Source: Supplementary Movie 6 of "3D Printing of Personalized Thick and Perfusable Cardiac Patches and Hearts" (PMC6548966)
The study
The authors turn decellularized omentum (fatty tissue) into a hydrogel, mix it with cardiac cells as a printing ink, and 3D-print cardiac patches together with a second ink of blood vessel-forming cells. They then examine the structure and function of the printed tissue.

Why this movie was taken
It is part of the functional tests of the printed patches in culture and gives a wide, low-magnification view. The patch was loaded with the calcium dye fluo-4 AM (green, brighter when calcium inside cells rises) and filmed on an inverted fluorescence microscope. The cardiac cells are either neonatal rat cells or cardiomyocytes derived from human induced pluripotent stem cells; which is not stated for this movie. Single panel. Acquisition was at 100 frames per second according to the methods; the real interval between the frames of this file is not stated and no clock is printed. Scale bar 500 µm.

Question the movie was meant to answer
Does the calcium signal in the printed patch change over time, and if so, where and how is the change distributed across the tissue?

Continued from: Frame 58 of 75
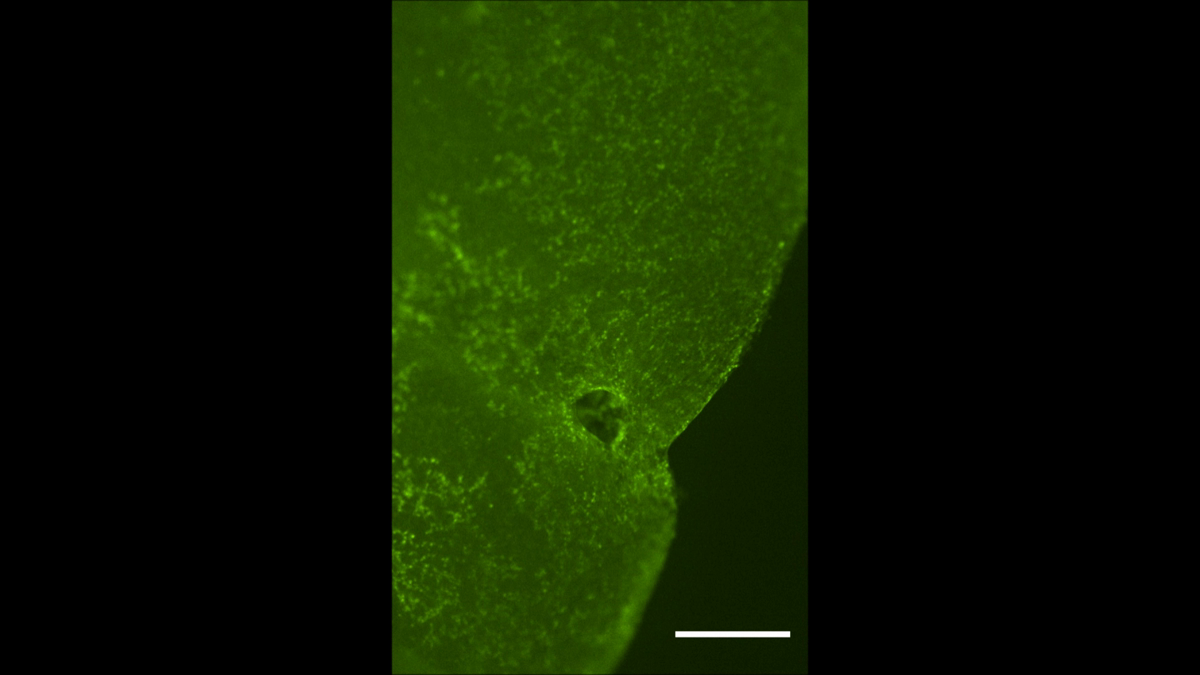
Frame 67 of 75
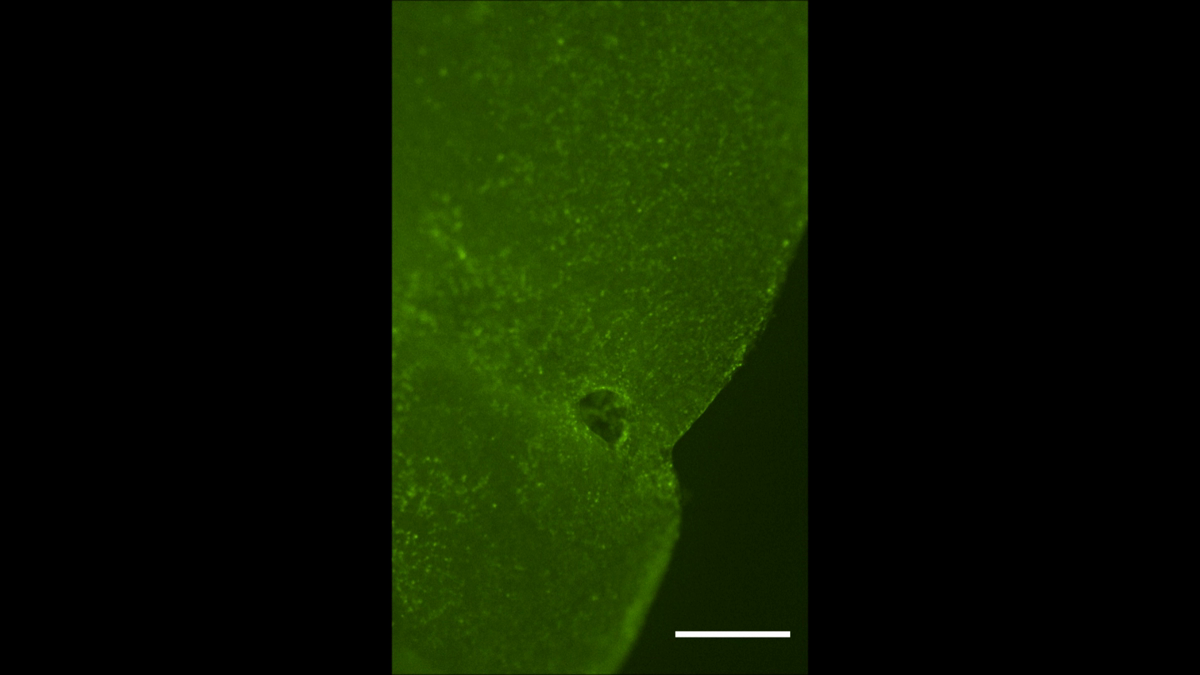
The patch is settling into its longest pause so far: its cells keep removing calcium from the third wave, and no fourth beat enters. Fluo-4 falls across the sheet, the opening's rim and the tissue beyond. The lower and deep interior clusters lose most of their remaining signal, dimming more early in the interval than near its end, as expected when calcium approaches its resting level. The surviving faint spots may reflect resting calcium, cell density or dye loading.

At the previous 21-frame spacing, a front should already be well into the upper patch. Its absence strengthens the case for a variable source, although a blocked beat outside the field is possible.

The tissue finishes relaxing: the late-contracting lower regions regain roughly 1% of their area and the upper sheet the last few tenths. On top of this, the whole visible sheet slides outward by about 14-18 µm, with interior cells, opening and free edge moving nearly alike. So uniform a slide is not local relaxation; gel drift, or release or pull by tissue outside the view, is more likely.

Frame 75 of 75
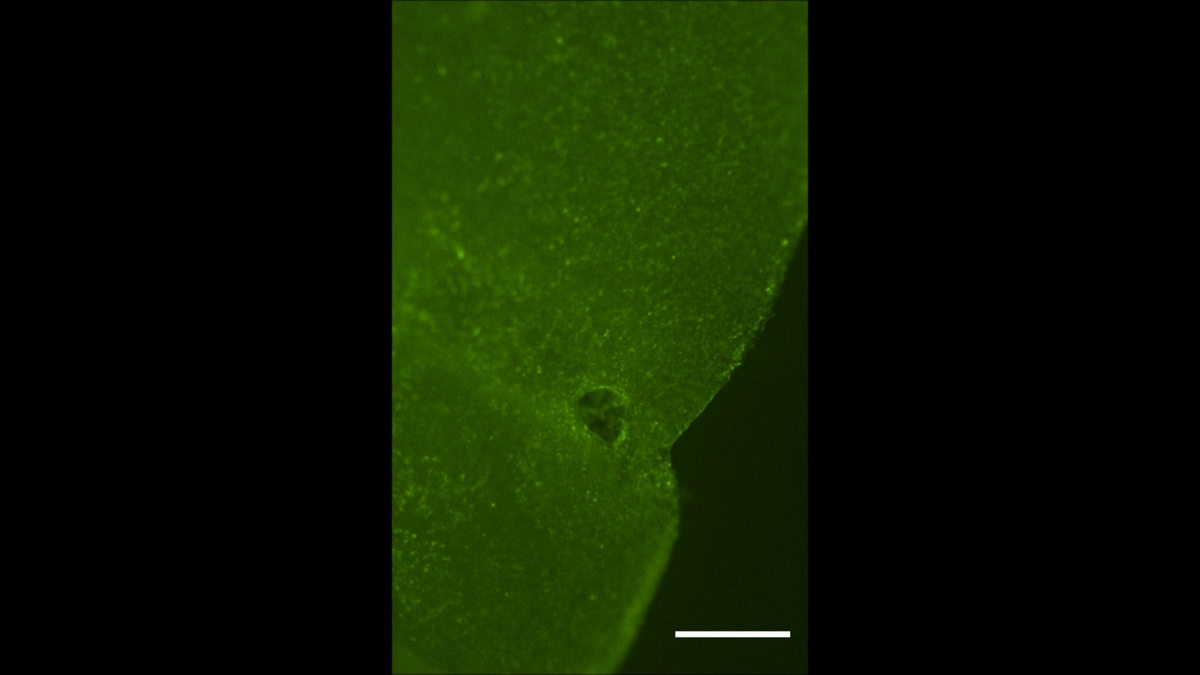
The patch stays quiescent to the end, with no fourth beat entering. Fluo-4 falls only slightly more, mainly in the lower and deep interior clusters, as these late-activated cells approach resting calcium. Bleaching probably contributes little, since all three waves reached almost the same peak brightness. The third front passed its 600 µm mark about 31 frames ago, so the pause is now at least twice the shortest interval. Successive intervals of about 15, 21 and more than 30 frames suggest a slowing or irregular source, though a blocked beat outside the field remains possible.

The notch creeps back inward by about 6 µm, and the opening and interior cells shift the same way, but the cells keep their spacing. This is a slide of the sheet without contraction, probably gel drift or pull from unseen tissue. It shows that the position of the notch is a poor gauge of contraction, whereas the earlier shortening of the tissue itself came after each calcium rise.

Overall, calcium in this patch rose in three waves that recruited tissue in a repeatable order, from the upper interior to the free edge, past the opening and on to the lower clusters, and contraction followed in the same order. This supports functional coupling both between cells and between calcium and force.

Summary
Cardiac cells in the gel behave as a coupled excitable network whose calcium waves drive contraction. Action potentials probably pass through gap junctions and trigger sarcoplasmic reticulum calcium release in each cell. Slower removal follows, probably by SERCA and the sodium-calcium exchanger. Fluo-4 reports this as a rise over one or two frames and a longer fade.

The movie opens with the patch clearing calcium from an earlier beat (frames 1-7). Three waves then enter from the upper end, near frames 6, 21 and 42. Each recruits the upper interior and then the free edge, passes the opening (about frames 12-13, 27-28 and 48-49), and reaches the far lower clusters last (about frames 15, 30 and 51). Recovery follows the same order. Shortly after calcium peaks in each region the tissue shortens, losing about 2-2.5% of its area in the upper sheet and 1-1.5% lower down, and then re-lengthens. After frame 52 the tissue clears calcium and stays quiet to frame 75. The notch shifts by 5-17 µm, but mostly because the whole sheet moves with it, at the end without any calcium rise, so its position is a poor gauge of contraction. Times are in frames because the real interval is unknown.

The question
The movie answers this clearly for the field shown: calcium changes repeatedly, as travelling waves rather than independent flicker or one simultaneous flash. Frames 7-17, 23-31 and 45-52 show the same activation order three times. Frame 49 captures it directly, with the upper patch and opening's rim bright while the lower clusters remain dim. Frame 31 shows nearly the whole sheet elevated, and frame 75 shows it close to rest.

It answers only partly how excitation travels. The source lies outside the field and the route around the opening is unresolved, although the lower clusters are activated from the opening's side in all three waves. Neither speed nor beat rate can be calculated. Brightness also reflects cell density and dye loading, so absolute calcium cannot be compared between regions.

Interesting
1. The beat slows: successive intervals are about 15, 21 and more than 30 frames, while travel through the patch barely changes. This suggests a variable pacemaker, though block outside the field is possible. I am confident of the relative timing, because the uneven frame spacing (every third step is about half as long) repeats too quickly to distort it; I am less sure of the cause. Longer, wider recordings with and without pacing would test it.

2. Contraction travels behind calcium. In each beat the upper sheet is shortest two or three frames after its calcium peaks, when the lower clusters are only starting to shorten, so the early part pulls on the late part. I am confident of this, because spacing between cells changes three times in step with calcium; active force is the likely cause. Blocking myosin with blebbistatin while recording calcium would test it.

3. Cells start the closely spaced beats before clearing their calcium. The lower clusters still held about a quarter of their signal range above the end level before the second wave, and about half that before the third. This could mean slow removal and raised diastolic calcium at faster rates. Bleaching contributes little, since peaks do not fall from wave to wave. Interior clusters beside the dense sheet also activate late in every wave, probably because cell-poor gel forces excitation along sparse bridges, as in neonatal rat layers with many non-conducting cells (PMC6438583). Ratiometric dye with pacing, and cutting candidate bridges, would test these ideas.

